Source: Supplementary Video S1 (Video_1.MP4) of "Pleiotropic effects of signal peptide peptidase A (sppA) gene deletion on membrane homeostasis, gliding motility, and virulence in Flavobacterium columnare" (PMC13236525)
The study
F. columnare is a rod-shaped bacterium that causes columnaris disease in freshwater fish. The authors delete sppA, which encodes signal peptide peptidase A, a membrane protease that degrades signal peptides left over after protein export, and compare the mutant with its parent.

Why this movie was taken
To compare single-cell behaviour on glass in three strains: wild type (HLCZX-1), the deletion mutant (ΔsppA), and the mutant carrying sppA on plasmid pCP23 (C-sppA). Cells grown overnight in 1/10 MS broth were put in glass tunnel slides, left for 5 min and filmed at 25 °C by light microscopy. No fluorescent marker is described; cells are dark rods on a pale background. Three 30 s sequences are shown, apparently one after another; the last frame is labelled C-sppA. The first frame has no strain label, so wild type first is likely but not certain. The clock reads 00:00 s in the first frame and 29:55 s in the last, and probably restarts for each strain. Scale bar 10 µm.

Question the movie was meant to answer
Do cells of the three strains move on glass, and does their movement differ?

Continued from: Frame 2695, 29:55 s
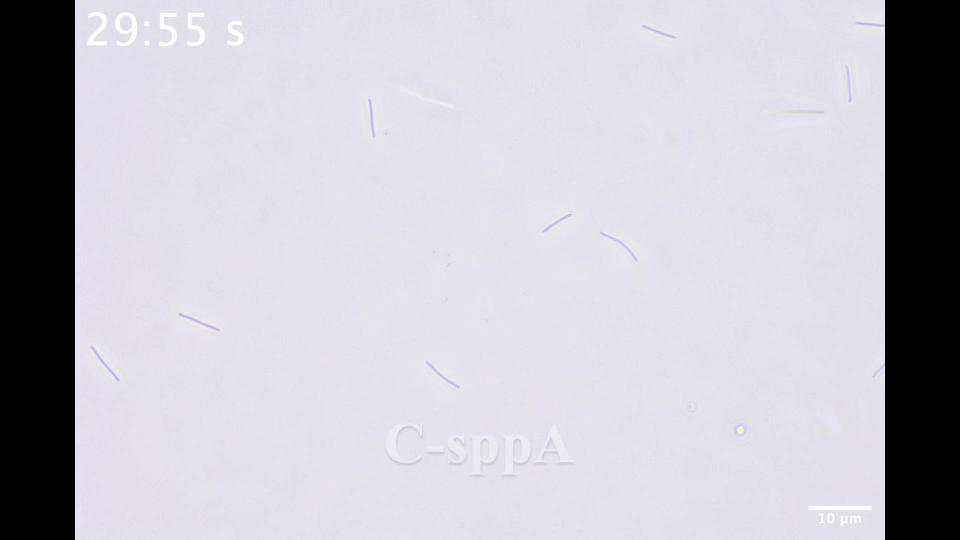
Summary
Gliding in *F. columnare* needs a grip on the glass and a motor to pull against it. In *F. johnsoniae*, proton-powered GldL/GldM motors move adhesins such as SprB along the cell surface [PMC8986121], and *F. columnare* probably works similarly.

By 11:41 all six starting wild-type rods had moved, and through 29:55 they ran independently at about 1–2 µm/s, with pauses, turns and, in three cells, clear reversals. Touching a neighbour did not permanently stop them.

The ΔsppA cells kept a normal rod shape and stayed on the glass, but none of roughly 17 glided through 29:55. Only loose ends swung slightly, while a suspended cell drifted.

C-sppA cells were gliding by 11:41 and continued to 29:55, at about 1.7–2.5 µm/s in the followed runs. SppA is therefore needed for propulsion here. Whether it supports adhesin export, motor energy or another step was not visible.

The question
Wild-type and C-sppA cells glide on glass; ΔsppA cells do not. The movie answers this clearly for these fields. Wild-type rods change position between 00:00 and 23:02, C-sppA rods between 00:10 and 29:55, and each ΔsppA rod ends within about 0.3 µm of where it began. Different headings and stationary debris rule out flow in the moving strains. Rescue by plasmid-borne sppA ties the defect to losing SppA.

It answers only partly how much movement differs between strains: there is one 30 s field each, with no replicates. The fastest sustained runs are about 2.0 µm/s in wild type and 2.5 µm/s in C-sppA, but the late C-sppA rods speed up and slow together, so uneven frame timing may explain part of this. Rare motile mutants and slow movement beyond 30 s remain untested.

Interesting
First, ΔsppA cells stay attached without gliding. Adhesion may use other surface molecules, or adhesins may be present but unpowered. The uncoupling is clear; its cause is not. An export block cannot be assumed, since *sppA* deletion in *Bacillus subtilis* caused no secretion defect [PMC7568657]. Label surface SprB-like adhesins to see whether they are present and moving, and measure proton motive force and type IX secretion.

Second, the bend in some gliding rods flips sides repeatedly, with a full cycle about every 5–6 s (roughly 8–10 µm of travel) in one wild-type and one C-sppA rod. A curved body may be rolling as adhesins follow a helical track, as *F. johnsoniae* cells do [PMC9870892]. I am moderately confident, because flexing could look similar and one C-sppA rod stopped flipping while it turned. Follow a bead fixed to the cell body, with fast three-dimensional imaging.

Third, gliding cells change heading by pivoting on one pole. A wild-type rod swings about 70° around its trailing pole, and a C-sppA rod stalled across two neighbours stands on its rear pole, falls the other way and glides off. Polar pivoting has been reported in *F. columnare* [PMC5879114], so I am confident of the pivot. Whether thermal motion or adhesins lift the free end is unknown. Image adhesins at the held pole during such turns, and count turns in many cells, adding ΔsppA with empty pCP23 as a control.

